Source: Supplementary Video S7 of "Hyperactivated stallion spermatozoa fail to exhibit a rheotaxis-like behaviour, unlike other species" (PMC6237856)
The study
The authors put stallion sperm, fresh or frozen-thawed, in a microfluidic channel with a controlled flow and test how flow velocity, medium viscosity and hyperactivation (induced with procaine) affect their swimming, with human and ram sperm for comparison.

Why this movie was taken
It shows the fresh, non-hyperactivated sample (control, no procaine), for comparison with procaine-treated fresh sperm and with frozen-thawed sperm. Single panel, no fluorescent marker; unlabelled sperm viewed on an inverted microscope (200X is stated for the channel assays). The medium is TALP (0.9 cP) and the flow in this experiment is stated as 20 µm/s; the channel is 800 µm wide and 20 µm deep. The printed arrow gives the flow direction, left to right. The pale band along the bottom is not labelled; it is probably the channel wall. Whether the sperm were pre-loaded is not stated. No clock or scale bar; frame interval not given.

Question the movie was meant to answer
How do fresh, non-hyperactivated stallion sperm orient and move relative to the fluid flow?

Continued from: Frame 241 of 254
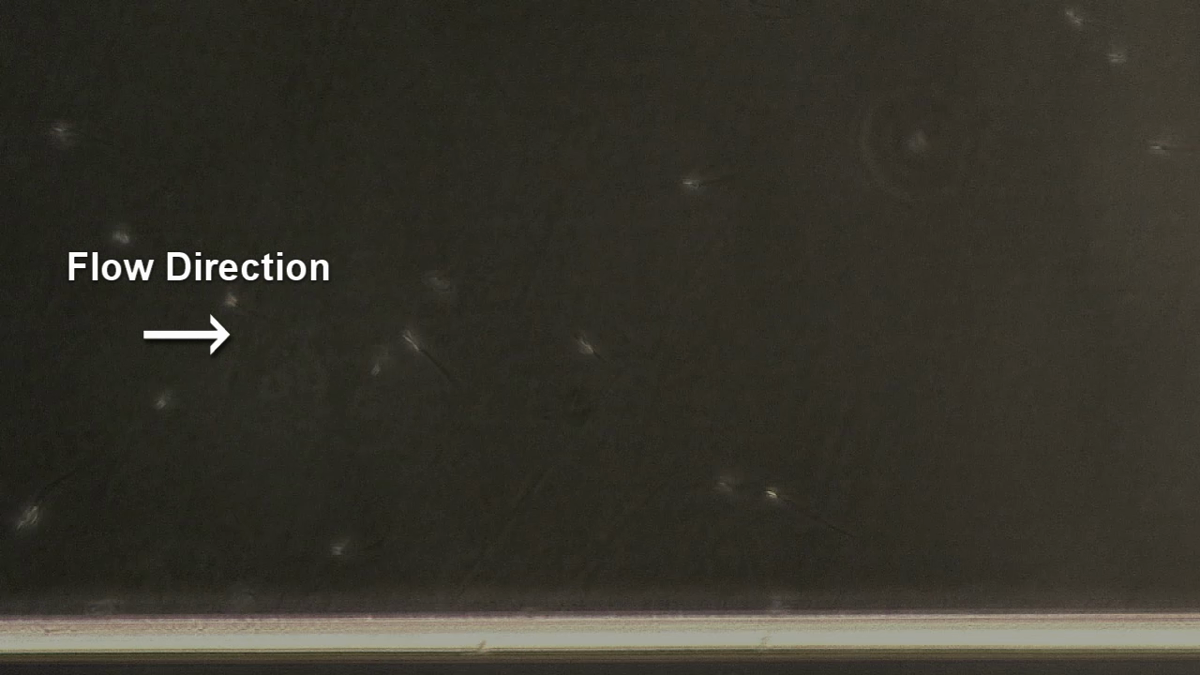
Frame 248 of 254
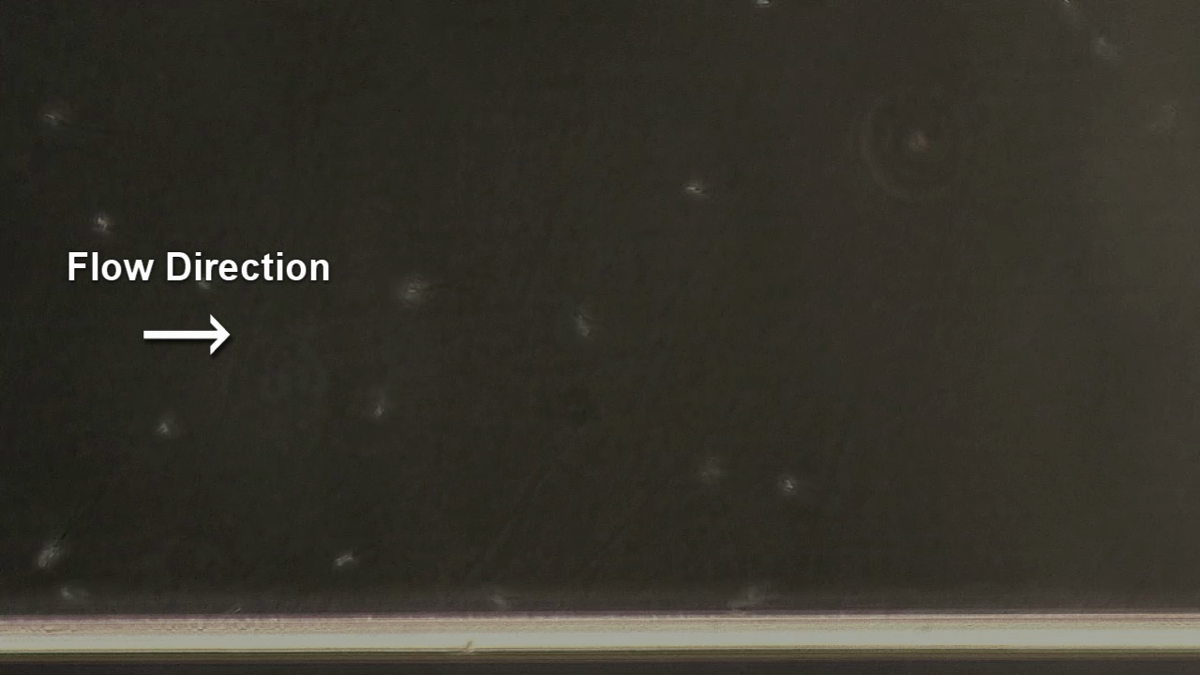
The current still turns much of these sperm's thrust into sideways travel, and few in the open channel now gain much ground. One central cell moves almost straight away from the side wall while its neighbour moves toward it, covering nearly as much distance with no net upstream gain. Both must be pushing partly upstream to avoid drifting down. The outward-moving cell ends overlapping a slower upstream swimmer, and the outcome cannot yet be seen.

Another midstream cell, last seen with its tail trailing downstream, now nearly holds station, so it has thrust close to local flow or is lightly stuck. The oblique sperm near the upstream edge keeps its tail behind it and still slips downstream about half as far as it travels wallward, supporting weaker thrust or faster local flow. The separated near-wall pair diverges further.

The sperm that turned inside the pale band now runs upstream along it, clearly faster than the midstream cells, so its thrust was ample once it faced the current. Other wall-edge sperm advance only about as far as the best midstream swimmer, so the advantage I linked to slower fluid there is not general.

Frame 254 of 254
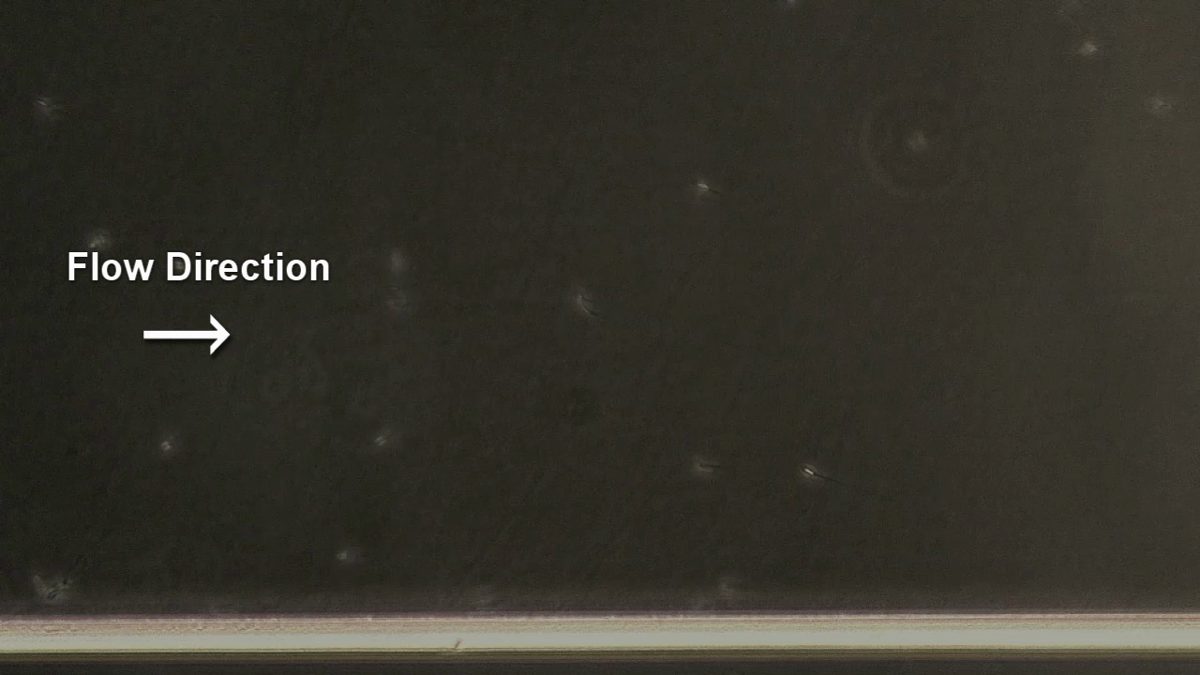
These sperm end the movie still dividing their thrust between resisting the current and crossing it. The overlapping central pair resolves: one cell continues away from the wall and upstream while the slower swimmer stays behind, again favouring passage without binding. Three upstream-half cells move mainly wallward with little net gain or loss, while the oblique one, its tail outward and downstream, reaches the wall edge and overlaps a neighbour. Whether contact turns it cannot be seen.

Orientation and progress also remain separate. The near-wall cell carried downstream and outward still faces largely upstream, its tail plainly trailing, and the midstream station-holder keeps the same posture. One wall-edge sperm gains most ground, another only about half as much, so the wall gives no uniform advantage in speed.

Across the movie, fresh sperm without procaine show upstream-biased swimming with persistent oblique headings. Two cells turned from downstream-leaning to upstream-facing at the true wall and one did so in open fluid, so turning can be seen as well as its outcome. Shear near surfaces probably drives it, but without depth or a flow step this movie cannot prove that mechanism.

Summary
Each sperm's track combines flagellar thrust with downstream drift. By frame 33 most cells advance against the flow while a dark speck, probably debris, drifts with it. Other passive particles drift at different speeds, so local flow varies, probably with depth. Taking the speck as the fluid, typical propulsion is near twice the current. Turning is visible. In open fluid, one cell heading downstream swings round until its tail trails downstream (frames 30–60). At the side, two downstream-leaning cells swim head-first into the pale band, stop at its far edge and pivot as their tails swing downstream, then swim upstream (frames 44–76 and 227–249). The band is thus probably fluid, its far edge the true wall. One weak swimmer faces upstream from the start yet slips downstream, and a downstream swimmer crosses the field at frames 76–114. Most encounters end in separation. Upstream progress weakens late: of the sperm followed, about nine in ten gain ground at frames 43–105, about half after frame 211. Real times are unknown because the frame interval is not given.

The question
Fresh, non-hyperactivated stallion sperm mostly orient and swim upstream in this flow, but alignment is incomplete: some cross the stream, a few swim downstream, and some face upstream while losing ground. In open fluid, about 30 of 44 tracked objects, nearly all sperm, moved upstream and 5 downstream, those few including passive particles. In the companion movie of fresh sperm without flow, headings along the same axis were balanced (19 against 15), and in the procaine channel movie essentially everything that moved drifted downstream. The upstream bias therefore belongs to flow acting on progressive swimmers. The movie answers the descriptive question clearly. The turns fit a passive shear mechanism, as reported for human sperm, whose beat does not change while turning [PMC4804285], but depth and beat shape are unresolved here.

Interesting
First, wall contact can reorient a sperm. Both downstream-leaning cells followed into the pale band left its far edge facing upstream, and two other cells that entered it also went on upstream. The head is probably held in slow fluid while the tail is swept downstream. I am confident of the pivot, less of the cause; repeating it without flow would test whether the wall alone picks a direction.

Second, upstream orientation can persist without progress. The weak swimmer (frames 1–220) and a near-wall cell (206–254) face upstream yet slip downstream. Holding alignment may need less thrust than advancing; partly inhibiting dynein, or stepping the flow, while tracking beat and heading would test it.

Third, many cells keep steady oblique courses, and one well-powered sperm crossed the whole field from frame 165, tilting increasingly downstream until it met the wall. In human sperm, shear combined with a chiral beat gives diagonal upstream swimming, weaker in bull sperm [PMC4031982], and floor and ceiling swimmers should then veer to opposite sides. That is a guess here; three-dimensional tracking with high-speed beat imaging would separate it from swimming deeper in the fluid or beating asymmetrically.

